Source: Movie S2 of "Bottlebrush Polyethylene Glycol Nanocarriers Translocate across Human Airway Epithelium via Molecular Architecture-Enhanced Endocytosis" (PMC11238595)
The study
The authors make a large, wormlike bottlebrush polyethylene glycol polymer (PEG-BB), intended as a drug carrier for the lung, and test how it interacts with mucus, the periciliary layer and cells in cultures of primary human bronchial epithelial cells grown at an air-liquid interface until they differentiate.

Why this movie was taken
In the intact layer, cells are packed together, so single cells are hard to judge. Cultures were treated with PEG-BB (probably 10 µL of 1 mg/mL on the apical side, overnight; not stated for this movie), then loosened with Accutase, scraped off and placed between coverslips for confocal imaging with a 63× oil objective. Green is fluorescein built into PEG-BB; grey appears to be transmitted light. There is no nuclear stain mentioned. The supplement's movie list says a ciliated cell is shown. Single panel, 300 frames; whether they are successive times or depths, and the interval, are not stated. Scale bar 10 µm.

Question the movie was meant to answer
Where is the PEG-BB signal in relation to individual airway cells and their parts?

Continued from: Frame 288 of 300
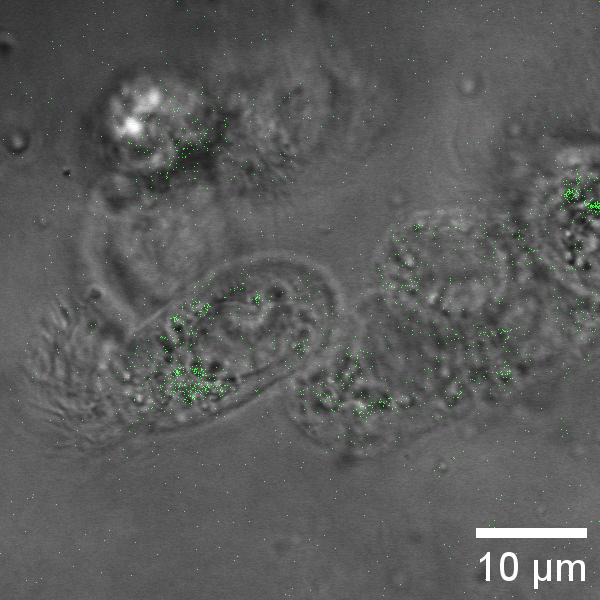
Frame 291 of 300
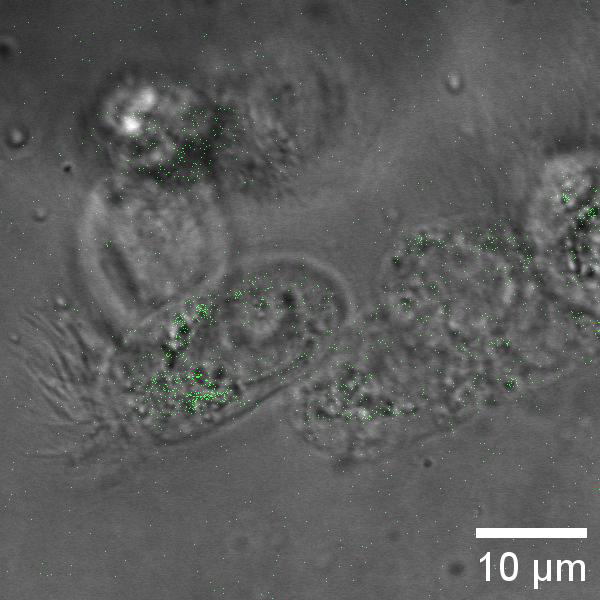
The ciliated cell reverses into another outward swing, again probably ciliary thrust. Its tuft opens from hooked strands into a long fan, as it did eight frames ago, while its dark granule hardly moves for one frame and then shifts outward about 1 µm. PEG-BB spreads back toward the ciliary base and the edge string stands out along its dark granules, but the cilia remain almost unlabelled. The cluster beside the probable nucleolus loosens although the nucleolus becomes clearer, modestly favouring vesicles at another depth.

The tilting neighbour shows its polymer-bearing cytoplasm from a new angle. PEG-BB first dots one flank of its probable nucleus, then lines a granular arc on the side away from the lower cell. Because the cell is shifting, different parts of a perinuclear vesicle store probably enter focus. The two clusters below recur about 1 µm along, nearly keeping their spacing, and the lower one still overlies a dark body, consistent with lysosomal storage. The granule-rich cell's spots dim as it tilts, which need not mean release.

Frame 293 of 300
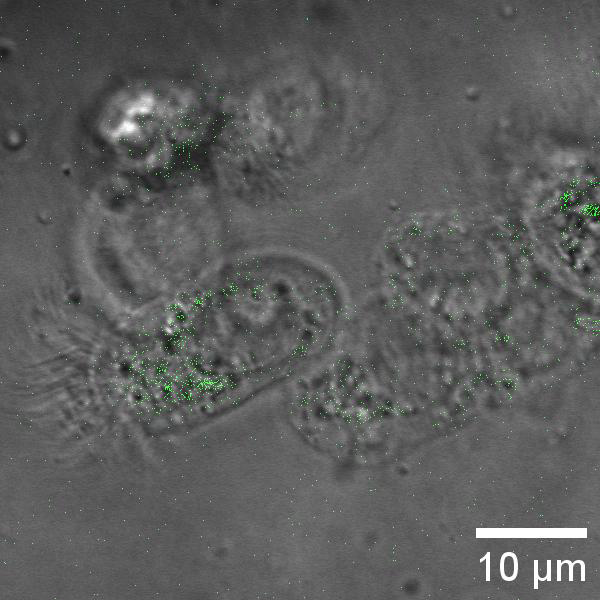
The ciliated cell again goes through the phase it showed eight frames ago, so its cilia probably still drive a steady rock. The tuft opens from a fan into long, nearly parallel strands, then bends into a shorter, sharper row. The timing is not exact: the dark granule shifts only slightly at first, then about 0.8 µm, mostly sideways toward the rounded cell, whereas last time it nearly stalled. Aliasing also remains possible.

As the cilia bend, PEG-BB spreads to just beneath the ciliary base, as at frame 285, while the cilia stay almost unlabelled. The granule-rich cell's two spots brighten within a frame, in nearly the same places, so their earlier dimming was a focus effect rather than release. The tilting neighbour's nuclear rim blurs and its signal scatters, while the two clusters below remain.

Particles below the cells drift about 2 to 4 µm toward the cilia side, while one on the opposite side moves about 2 µm the other way. Recirculating ciliary flow could do this.

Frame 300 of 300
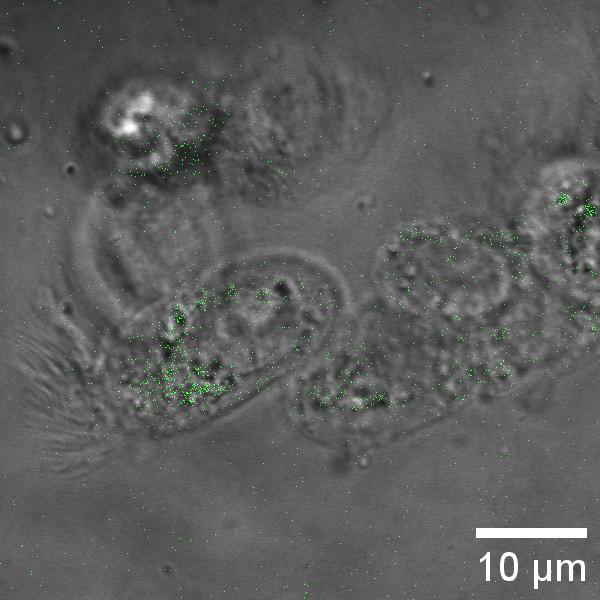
The ciliated cell finishes the recording still rocking, with its cilia the probable drive. Its tuft curls from the bent row into hooked, swept strands, then reopens by the last two frames as a long fan, close to the eight-frame rhythm. The dark granule swings back by about 1 µm over the last few frames, ending near where it was at frame 293. Beat frequency remains unknown.

PEG-BB gathers into a compact clump while the cilia are hooked and loosens again as they fan out, as tilt predicts, while the cilia remain almost unlabelled. As the tilting neighbour's probable nucleus sharpens, polymer signal dots its granular rim and stays sparser inside, strengthening the case for cytoplasmic storage. The granule-rich cell's two spots end in nearly the same places, so no uptake or release is evident.

Two particles above the cells now drift about 3 to 4 µm toward the cilia side, weakening frame 293's suggestion of recirculating flow. Endosomes or lysosomes remain the likeliest stores, though no marker confirms them.

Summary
Ciliated airway cells normally move mucus with dynein-driven cilia, while endosomes and lysosomes in their cytoplasm sort material taken up from the surface. Here the cilia kept working after detachment. From frame 1 to 300 the best-focused cell's cilia cycled through the same postures and rocked its body by about 1.2 to 1.5 µm, occasionally more, without weakening. Postures recurred about every five frames at first and about every eight by the end. Timing differences along each frame's scan lines suggest roughly one true beat per frame, so this slow rhythm is probably an alias. Its lengthening then needs only a small change in beat rate, and the apparent order of postures may be reversed. Rounded and refractile neighbours rocked at this pace, but the granule-rich and tilting neighbours followed a second, faster sampled rhythm, about four to five frames, plainest after frame 160.

PEG-BB signal was already inside the cells at frame 1, so uptake itself was not recorded. Its main store stayed between cilia and nucleus, with a second string along granules at the cell's edge. Its spreading and brightness rose and fell at the rocking rhythm, as tilt through focus predicts. Neighbours carried unequal loads, and no uptake or release was evident. Drifting labelled particles had no visible source.

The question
The movie answers this partly. PEG-BB signal lies mainly in the cytoplasm, concentrated in the ciliated cell between the ciliary base and the probable nucleus. Frames 1, 153 and 283 show this well. Averaged over the movie, the cilia carry about as little signal as the open medium, even though they are often sharply focused, as at frame 252; thin, moving cilia could still hide a weak coat. Signal is sparse over most of the probable nucleus, and at frame 300 it dots the granular rim of a neighbour's. Clusters move with granules, suggesting endosomes or lysosomes. In lung cancer cells, a DNA-carrying bottlebrush polymer reaches lysosomes within a day (PMC9906284). Without organelle, membrane or nuclear markers, or an untreated control, the compartment and the autofluorescence contribution remain open.

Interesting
First, neighbouring cells differ in load: the granule-rich cell holds bright spots, while the rounded cell beside the ciliated one stays barely above the medium. Uptake could depend on cell type or surface exposure. The difference is fairly sure at these focal planes, its cause is not. Z-stacks with cell-type markers, dextran uptake and untreated controls would test it.

Second, a small cluster recurs at the edge of the probable nucleolus (frames 264 and 288) and moves with the cell. It continues the string of label along the nuclear rim, which favours a vesicle above or below the nucleus over nuclear signal. The cluster is real label and its depth uncertain. Three-dimensional imaging with DNA and nucleolar stains would decide.

Third, detached, polymer-loaded ciliated cells keep beating, and two apparently independent beats rock two groups of neighbours. Both sampled rhythms slow together, so a shared influence such as temperature may shift both beats slightly. Cultured human bronchial cilia beat near 8 Hz at 37 °C (PMC11354224); the rate here is unknown without the frame interval. High-speed imaging of treated and untreated cells, with a dynein inhibitor, would test the drive and any polymer effect.

